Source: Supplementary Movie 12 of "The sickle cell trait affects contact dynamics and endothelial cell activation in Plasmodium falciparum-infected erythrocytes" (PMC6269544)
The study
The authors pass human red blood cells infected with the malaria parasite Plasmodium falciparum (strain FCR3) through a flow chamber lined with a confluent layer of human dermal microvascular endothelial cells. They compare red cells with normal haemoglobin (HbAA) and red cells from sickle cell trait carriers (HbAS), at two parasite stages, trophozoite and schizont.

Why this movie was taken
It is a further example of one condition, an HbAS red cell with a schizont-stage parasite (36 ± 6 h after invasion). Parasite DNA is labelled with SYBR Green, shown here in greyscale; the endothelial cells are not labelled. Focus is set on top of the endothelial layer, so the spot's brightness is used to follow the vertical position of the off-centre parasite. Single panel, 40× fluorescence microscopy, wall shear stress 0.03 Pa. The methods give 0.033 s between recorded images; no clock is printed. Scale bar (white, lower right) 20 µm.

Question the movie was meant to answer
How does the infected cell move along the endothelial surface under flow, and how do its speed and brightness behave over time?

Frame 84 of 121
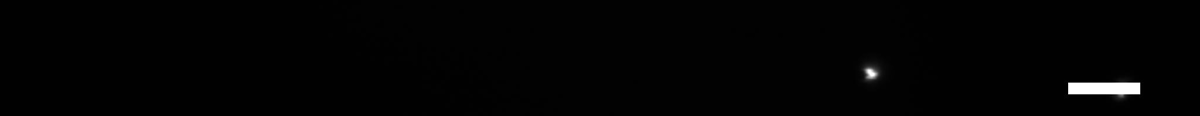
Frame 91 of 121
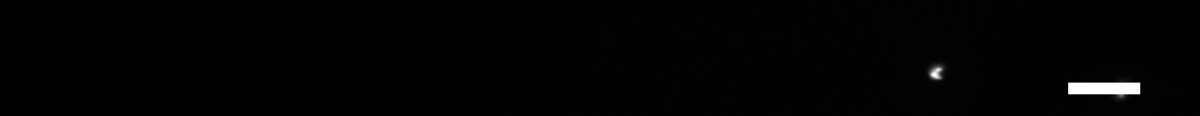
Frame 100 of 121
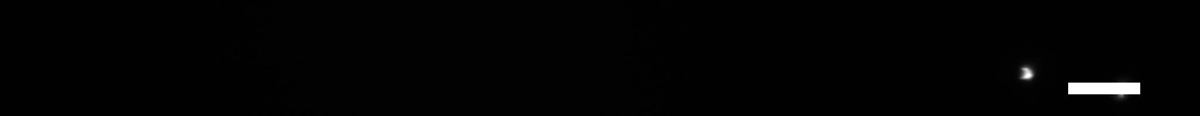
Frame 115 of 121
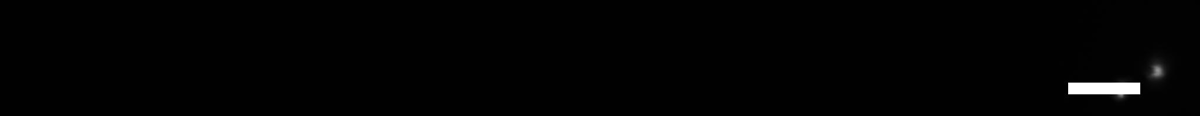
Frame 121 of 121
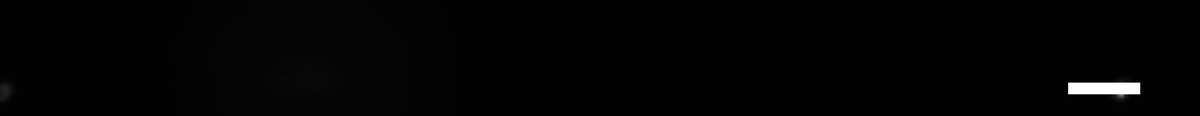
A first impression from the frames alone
The rolling cell slows before a stationary labelled object, shifts away from it, then speeds up once past. Seen: the only sustained slowing comes just upstream of the one stationary glow in the strip. Between frames 103 and 110 the parasite moves about 2.1 µm per frame (roughly 62 µm/s), against about 2.5 µm per frame (75 µm/s) in the similar trailing phase at frames 73-76 and 90-93. From about frame 107 to 114 it shifts roughly 0.9 µm sideways, away from the glow, and leaves at about 100 µm/s. As the cell passes, the visible edge of the glow is only about 7 µm to the side, and its centre may lie closer under the scale bar. Inference: if the glow is an arrested infected cell, it could slow near-wall flow upstream, push the passing cell aside and release it. Arrested cells would then alter the rolling of later ones without direct adhesion. The notes treated the slowing and the glow separately. A single pass cannot exclude coincidence, an endothelial bulge or a local sticky patch.

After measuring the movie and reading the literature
Rolling malaria-infected cells swerve past stuck objects
In five close passes by four malaria-infected red cells, the rolling cell swung about 1-2 µm sideways, away from a stuck labelled object, whereas the slowing beforehand was not consistent and largely fits the cell's turning rhythm.

What cannot be tested comes first: these movies show only DNA label, so neither the stuck object's identity nor contact nor flow is visible, and the slowing cannot be separated from turning phase with so few passes.

In Movie 12 a schizont-infected sickle-trait cell reaches its lowest speed, 58 µm/s at frame 108, about 9 µm upstream of a fixed labelled spot. It shifts about 0.9 µm away over frames 107-112 and leaves at 91-106 µm/s. The first reader's events are therefore present. An identical row cut-off in every frame leaves them in place.

The slowing is mostly ordinary. The off-centre parasite makes measured speed dip once per turn, and dips were already deepening: 86, 76, 75, 61 µm/s. The exit speed matches earlier peaks. The authors plot this dip without comment in Supplementary Fig. 5d. Compared with its own track, the slow-before, fast-after contrast is extreme in Movie 12 but not in the three other passes that could be tested (83rd, 38th and 55th percentile). Braking by the object is possible here, but it does not repeat.

The swerve does repeat. All four other close passes, in Movies 2, 3 and 11, also go away from the object. That makes 5 of 5 passes by 4 cells, with windowed bumps of 0.5-2.0 µm. None of 20,000 random placements gave as large an average, though the tracks are short, two windows overlap and the test was chosen afterwards. In Movie 11 one cell bends one way round the first object and the other way round the second. Evidence against: the edge facing the object moves unusually in only 2 of 5 passes, the return in Movie 12 is slight, and another cell overtakes in Movie 2. Also, the paper's simulations show sickle-trait trophozoites swaying by several µm on an empty wall (Fig. 7a), which could account for part of Movies 3 and 11.

I read this as deflection by contact or diverted flow, added to turning. That mechanism is inferred. Disturbed flow around adherent cells is known for leukocytes and tumour cells; what is left as new is the swerve in these four infected cells, not found in limited searches. Brightfield outlines, many passes at graded distance with matched turning phase, and fixed beads on a non-adhesive wall would test cause and any braking.

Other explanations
A. Object brakes the cell (about 20%). For: minimum 9 µm upstream; speed contrast +29 µm/s is the largest in Movie 12. Against: other contrasts are at the 83rd, 38th (-10 µm/s) and 55th percentile of their tracks, so 1 of 4 testable stands out; Movie 2 not testable by this measure, though 33 rises to 42 µm/s; slowing is already present 24 µm upstream; Movies 4 and 9 have regular dips without near objects.
B. Endothelial relief or local stickiness, as contributor to the slow decline (about 40%, not exclusive). For: decline over about 150 µm. Travel per turn stays near constant, which argues against abrupt sticking (inference). Untestable here.
C. Intrinsic sideways sway or parasite reorientation during turning (about 25% as main cause of the shifts). For: simulated sickle-trait trophozoite footprints sway by several µm on a flat, empty wall (Fig. 7a), relevant to Movies 3 and 11; crescent shape changes in Movie 12. Against: schizont footprints sway less, yet Movies 2 and 12 shift; the sign matches the object in 5 of 5; sizes exceed the rest of each track.
D. Bar or tracking artefact (under 5%): common row cut-off changes little; authors' plot has the same dip.

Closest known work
Nearest: PMC3281875 (passages opened): flow measured and simulated around adherent leukocytes and tumour cells. Same: an adherent cell disturbs near-wall flow and affects approaching cells according to position. Differs: no malaria, no track of a rolling red cell swerving.
PMC7066226 (passages opened): tracks infected cells on receptors; matched passages have no encounters.
PMC3665641 (passages opened): infected-cell adhesion under flow; matched passages have no encounters.
PMC6269544 (source, opened): sway simulated on an empty wall, no encounter analysis found.
Left as new: the swerve, 5 of 5 passes in 4 infected cells, not found in limited searches. Hydrodynamic recruitment of leukocytes is a lead from memory; the original paper was not returned.

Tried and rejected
Bar occlusion as cause: rejected. Slowing as unique: rejected. Object braking as general: speed contrast at 100th, 83rd, 38th, 55th percentile. Near-edge test: weak in 3 of 5. Early automatic tracks of Movies 2 and 3 jumped or were lost; the 157 µm/s Movie 2 track is the out-of-focus overtaker. Seeded re-tracking was used. The bump exactly at the Movie 2 object could not be computed (track ends too soon), so its windowed maximum just upstream was used. The brightness minimum at frame 113 was not used as evidence of riding over the object. A displaced-looking cell in Movie 3 frame 46 was skipped.

